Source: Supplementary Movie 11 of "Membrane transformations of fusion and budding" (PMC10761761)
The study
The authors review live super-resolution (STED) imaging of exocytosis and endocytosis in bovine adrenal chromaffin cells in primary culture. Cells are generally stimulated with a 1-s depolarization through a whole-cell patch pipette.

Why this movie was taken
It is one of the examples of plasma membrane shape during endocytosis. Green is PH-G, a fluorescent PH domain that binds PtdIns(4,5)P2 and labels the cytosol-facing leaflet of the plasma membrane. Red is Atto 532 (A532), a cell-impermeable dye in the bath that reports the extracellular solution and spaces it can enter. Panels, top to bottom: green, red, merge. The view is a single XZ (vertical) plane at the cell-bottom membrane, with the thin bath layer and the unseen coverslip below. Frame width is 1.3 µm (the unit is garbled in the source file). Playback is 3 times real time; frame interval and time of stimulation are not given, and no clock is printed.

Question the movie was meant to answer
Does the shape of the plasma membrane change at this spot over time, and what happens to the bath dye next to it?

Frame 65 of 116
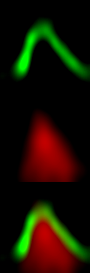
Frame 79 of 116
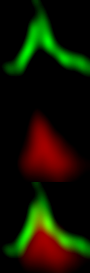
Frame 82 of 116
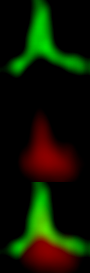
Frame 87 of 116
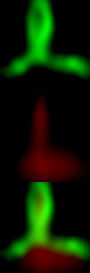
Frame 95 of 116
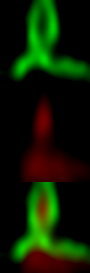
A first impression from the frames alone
The Λ zips shut from tip to base, then a dye-filled head re-opens inside the stalk. Seen: the walls merge first at the tip (frame 79) and then downward, giving a PH-G column with no resolved lumen (82-83). A dark lumen then appears high in this column (86-89) and lengthens toward the base (93-96), while A532 in it rises and comes to outshine the basal bath. Background: the usual Λ-to-Ω scheme narrows the base of a pit whose dome stays open. Inference: this pit seems to pass through a collapsed tube and then re-inflate at its inner end, so the Ω head would be made by local swelling and the neck would be the part that never re-opens. Swelling needs outward pull on the walls, water and dye entry through an unresolved neck, or relaxed tension. Alternatives: the pit tilted out of the XZ plane and back, or the head is a separate compartment that joined the tip.

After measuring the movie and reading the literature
Endocytic pit looks solid, then a head appears
In one recorded event in an adrenal chromaffin cell, a tent-shaped pit in the cell membrane narrowed to a stalk that still held outside dye, and its upper part then widened into a bulb above a tight neck, but a pit leaning out of the single imaged plane could give part of that look.

The decisive test is missing: this is one event in one vertical plane, with no neighbouring planes and with the top of the pit outside the field. Nothing about force, water flow, actin or dynamin was measured here.

What is seen is a tent-shaped pit becoming a stalk, then a dye-filled head on a neck that finally loses its dye. The point where two walls can be separated moves down from row 36 to about row 52 between frames 76 and 82. From frame 84 a lumen appears high in the stalk and deepens to 70% contrast by frame 93. Saturation and repeated frames do not explain it.

"Zips shut" is too strong. Outside dye runs through the stalk throughout, though dimmer, so there was still a fluid path. "Re-opens" holds only in part. Measured from the base membrane, which itself drops about five rows, the profile 404 nm up narrows from 346 to 245 nm and returns to 375 nm. At 577 nm and above it is narrowest by frames 80-81 and then only widens, because that level began as the tip spike.

A hollow tube blurred by the microscope can look solid up to about 160 nm across. But 15 of 90 profiles, 10 of them in frames 88-93, look more solid than a centred tube should. Blur along Z at the head-neck junction, or a plane about 80 nm off axis, would each explain this. So the diameter is not known, and tilt remains a serious rival.

Of four other real movies opened, none shows the full sequence. In three of three where a base closes (9, 10, 13), the dome stays open; Movie 8 has a solid tip column without a head.

The most likely explanation, at about 0.55, is pulling plus base constriction through a narrow tube. The authors' own simulation narrows and re-widens without inflation: half-width 0.85, 0.56, then 0.82. The nearest paper opened, PMC9237132, already has tip spikes, a computed tube shape and base constriction. What is left as new is this single live example, with merging first under the tip.

The source paper shows the event in Fig. 5b IV but appears to skip the solid-column stage. I read the only supplementary document; the original 2021 study was not available. This is an ordinary transition with an unremarked intermediate of modest interest. Active re-inflation is untested and not needed to explain the pictures.

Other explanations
1. Off-axis or tilted cut in the fixed Y plane, alone: about 0.27 (raised after). FOR: 15 of 90 profiles too solid for a centred tube; an 80 nm offset hides a 200-240 nm lumen; walls unequal at frames 84-89; the methods paper notes spikes deviating from the fixed plane. AGAINST: dye remains continuous and smoothly changing; 10 of those 15 come at 88-93, at the head-neck junction, where Z blur is an alternative. May act together with the favoured reading.
2. True collapse then active re-inflation: about 0.08. FOR: width at 404 nm height falls 346 to 245 and recovers to 375 nm. AGAINST: no emptied stage; simulation gives narrow-then-widen without inflation. Untested: pressure, flow, tension.
3. A separate compartment or a dome formed above the frame: about 0.07. FOR: top off field; lumen centre moves from about row 22 to 29 (frames 88-97). AGAINST: dye extends up from below as a taper; no sudden step.
4. Processing artefact: about 0.03 for the event. The change spans many frames in both channels, but Huygens deconvolution makes dip depth non-linear.

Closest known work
Nearest opened: PMC9237132, same group and system. Same: tip spikes in 38 of 79 Flat-to-Λ events; tip pull and dynamin base constriction; a computed diagram that includes a tube shape; a simulation that narrows and then forms a head; open pores too small to see, recognised by A532. Differs and is left as new: one live event whose whole visible stalk looks solid before a head lumen appears, with merging first under the tip. I did not see this in the passages read, and did not see its figures or ref. 66.
PMC9444071 (opened in passages): review of the same steps, no such stage seen. PMC11166961 (opened in passages): clathrin and pore closure, a different step. PMC4627814 (search result only): endocytic shape mechanics.

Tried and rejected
Closed tube: not supported, dye persists. Tube diameter of 130-170 nm from the centred model: withdrawn as too narrow a range after a check. Rigid shift of the base as the cause of re-widening: tested by measuring from the base, rejected at mid height. Head dye concentration: not measurable. Saturation and duplicate frames: rejected. A uniform clock from Fig. 5b IV: inconsistent. The blur fit failed at frame 105 (rms 25.5). The cross-movie peak picking sometimes picks flank peaks, so only trends also visible by eye were used.

